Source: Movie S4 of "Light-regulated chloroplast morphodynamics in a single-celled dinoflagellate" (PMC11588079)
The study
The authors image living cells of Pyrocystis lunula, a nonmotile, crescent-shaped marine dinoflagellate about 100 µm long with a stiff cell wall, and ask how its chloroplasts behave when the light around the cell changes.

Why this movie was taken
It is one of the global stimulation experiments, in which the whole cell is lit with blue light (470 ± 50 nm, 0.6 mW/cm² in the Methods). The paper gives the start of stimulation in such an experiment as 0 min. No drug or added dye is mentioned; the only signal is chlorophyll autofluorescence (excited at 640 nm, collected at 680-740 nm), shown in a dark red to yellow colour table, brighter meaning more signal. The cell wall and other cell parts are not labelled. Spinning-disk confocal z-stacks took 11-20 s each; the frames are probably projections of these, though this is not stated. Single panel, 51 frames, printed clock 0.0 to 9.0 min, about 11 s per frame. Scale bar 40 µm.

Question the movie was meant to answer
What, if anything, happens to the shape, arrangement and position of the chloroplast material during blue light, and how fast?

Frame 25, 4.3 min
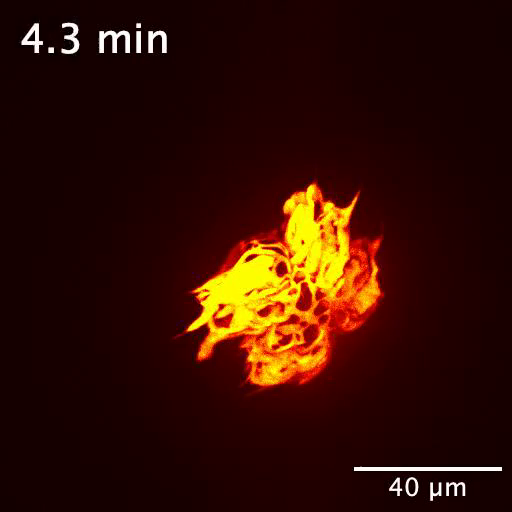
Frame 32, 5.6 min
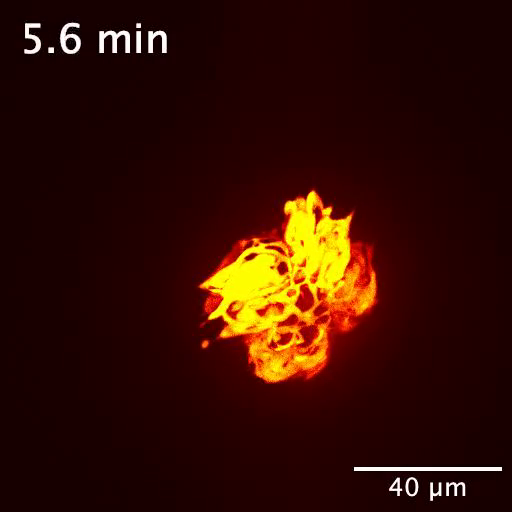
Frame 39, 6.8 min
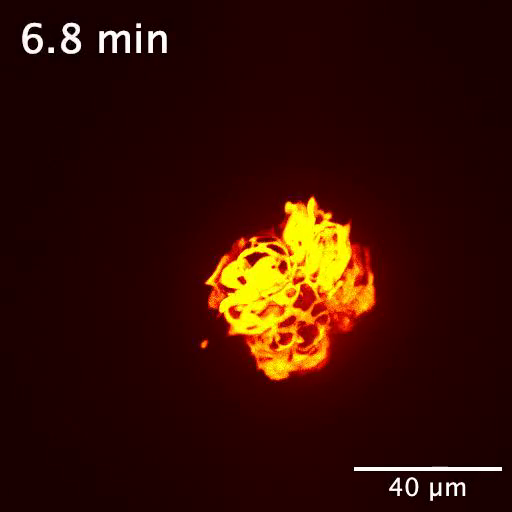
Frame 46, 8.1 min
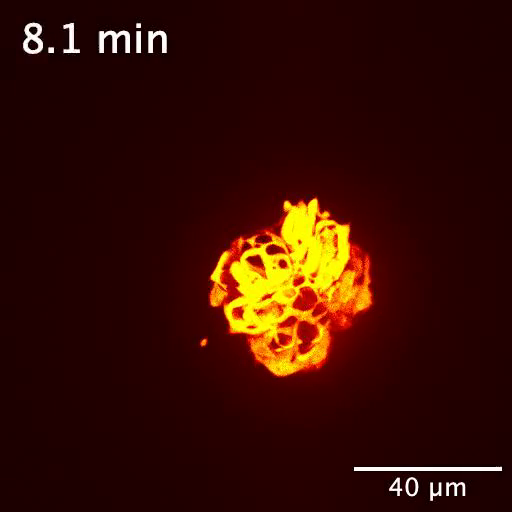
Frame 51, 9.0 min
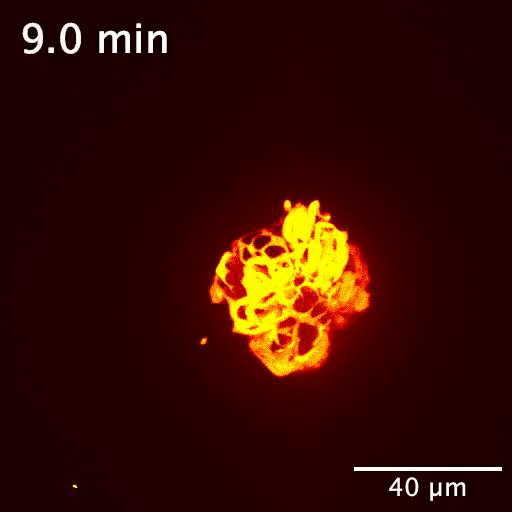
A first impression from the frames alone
Holes appear at the lobe's rim while inner ones fill, like a slow inward flow at constant outline. Seen: after the outer edges have nearly stopped, the hole under the arched strand narrows to a wedge and then a slit, and lies roughly 2-3 µm deeper by the end, while new holes separated by struts enlarge just inside the rim and a gap opens beside the outer strand. Inference: packed material is still being pulled toward the bend at about 0.02 µm/s while the rim strand is held, so the plateau may be an active balance of pull and edge attachment. Strands sliding past one another in depth could produce a similar picture.

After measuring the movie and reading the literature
One chloroplast lobe still rearranges after others slow
In one blue-lit algal cell, one of five measured regions of the compacted chloroplast clearly kept rearranging in the last two minutes, closing an inner gap and opening gaps near its edge, but whether this is true inward pulling or layers overlapping in depth was not resolved.

The test that would decide this finding, following strand junctions in 3D, is missing. My attempt with the node positions drawn in Movie S7 did not show the lobe moving inward, though its power was low. What follows is what is seen in projection, in one lobe of one cell.

When blue light falls on Pyrocystis lunula, its net-like chloroplast is hauled to the middle of the cell. The first reader noticed that, once most edges had slowed, holes in one lobe seemed to move: an inner one filled while others opened at the rim.

The rearrangement is there. The inner hole grows from 4.7 um2 at frame 33 to 17-18 at frames 42-44, then shrinks to 4.8 at frame 51. Along one line through it, the deep edge retreats almost 6 um by frame 45; the arched strand above then moves 3.6 um inward by frame 51. A rim hole nearly doubles and another appears. Four control regions shift by no more than 0.25 um. Inward flow is 14.5 nm/s in this lobe, and -0.6 to 5.5 in the four other regions; two of those, SW and right, still creep inward.

Three parts of the claim fail. The hole expands before it narrows. The outline still shrinks, by 6.5%. And the arch is not held; only the thin outermost strand stays near place. A balance of pull and attachment is therefore not shown.

Some measurements also go against simple inward pulling. After frame 45 the hole's deep edge comes back outward by 1.3 um, and the newer rim hole shrinks after appearing. A fainter layer shows inside the closing hole, and S7 nodes of different apparent depth lie close together. Layers do overlap, so sliding or rolling in depth is a serious rival, about one in three. I still favour uneven late completion of the contraction, at about 55%. Rounding vacuoles are less likely, though clear round bodies sit at the rim in Movie S1 and Fig. S2C.

The full pattern recurred in 0 of 3 other cells (S1, S5, S6), with blur weakening the negatives. S7 is the same recording.

The paper describes buckling, hole closure and material flow, and Fig. 3 plots nodes still moving and area still falling at 9 min. What is left as new is small: rim holes opening while inner ones close, in one lobe. Tracking junctions in the deposited stacks would separate inward motion from overlap; an actin inhibitor added at 6 min would test the pull.

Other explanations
1. Layers sliding past one another in depth, or the lobe rolling (about 33%, and likely a contributor). SEEN for: a fainter layer inside the hole from f39; S7 nodes of very different colour, apparently depth, close together; the deep edge reversing after f45. Against: the ordered 3-6 um edge shifts. Untested in 3D.
2. Clear vacuoles rounding or swelling at the rim (about 10%). For: rim holes become rounded, and round clear bodies sit at the rim in S1 and Fig. S2C. Against: the outer-left gap has a scalloped, irregular edge. Only chlorophyll is imaged, so not tested.
3. Drift, focus, bleaching or display scaling (about 2%). Controls moved no more than 0.25 um; the sharpness index was noisy (0.68-0.95) without trend; total displayed signal rose 1.4% from f39 to f51.

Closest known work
PMC11588079 (source; opened and read): nearest known. Same cell and process: hole closure, buckling, material flow, nodes still moving late. Left as new: only the description that rim holes open while inner ones close, in 1 lobe at about 7-9 min.
PMC4853393 (opened for keyword passages only; the hit was in its reference list): review of chloroplast photomovement in green plants, with separate organelles. Its abstract was seen in a check.
PMC4911103, PMC5815851 (not opened; titles and openings): actin-dependent chloroplast attachment, and actin anchor points for stromules, in plants.
Searches gave no other paper on late hole redistribution in Pyrocystis; they cover openly licensed titles and abstracts only. The paper's ref. 45 on diurnal chloroplast motion was not read.

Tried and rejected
- Drift or focus change: rejected by four control regions.
- Smooth decay of lobe motion: flow in 5-frame means was 15.4, 5.6, 5.7, 11.4, 11.4, 19.0 nm/s, so no simple decay in this lobe; one cell only.
- Depth test with S7 node colours: attempted, did not support an inward shift, low power.
- Hole area in S5 and S6 by threshold: too blurred and dim to count as firm absence.
- Debris spot as fiducial: moves ~0.8 um itself, not used.
- My first wording, 'stepwise' contraction as a general property: withdrawn, since it rests on one ~1 um step.

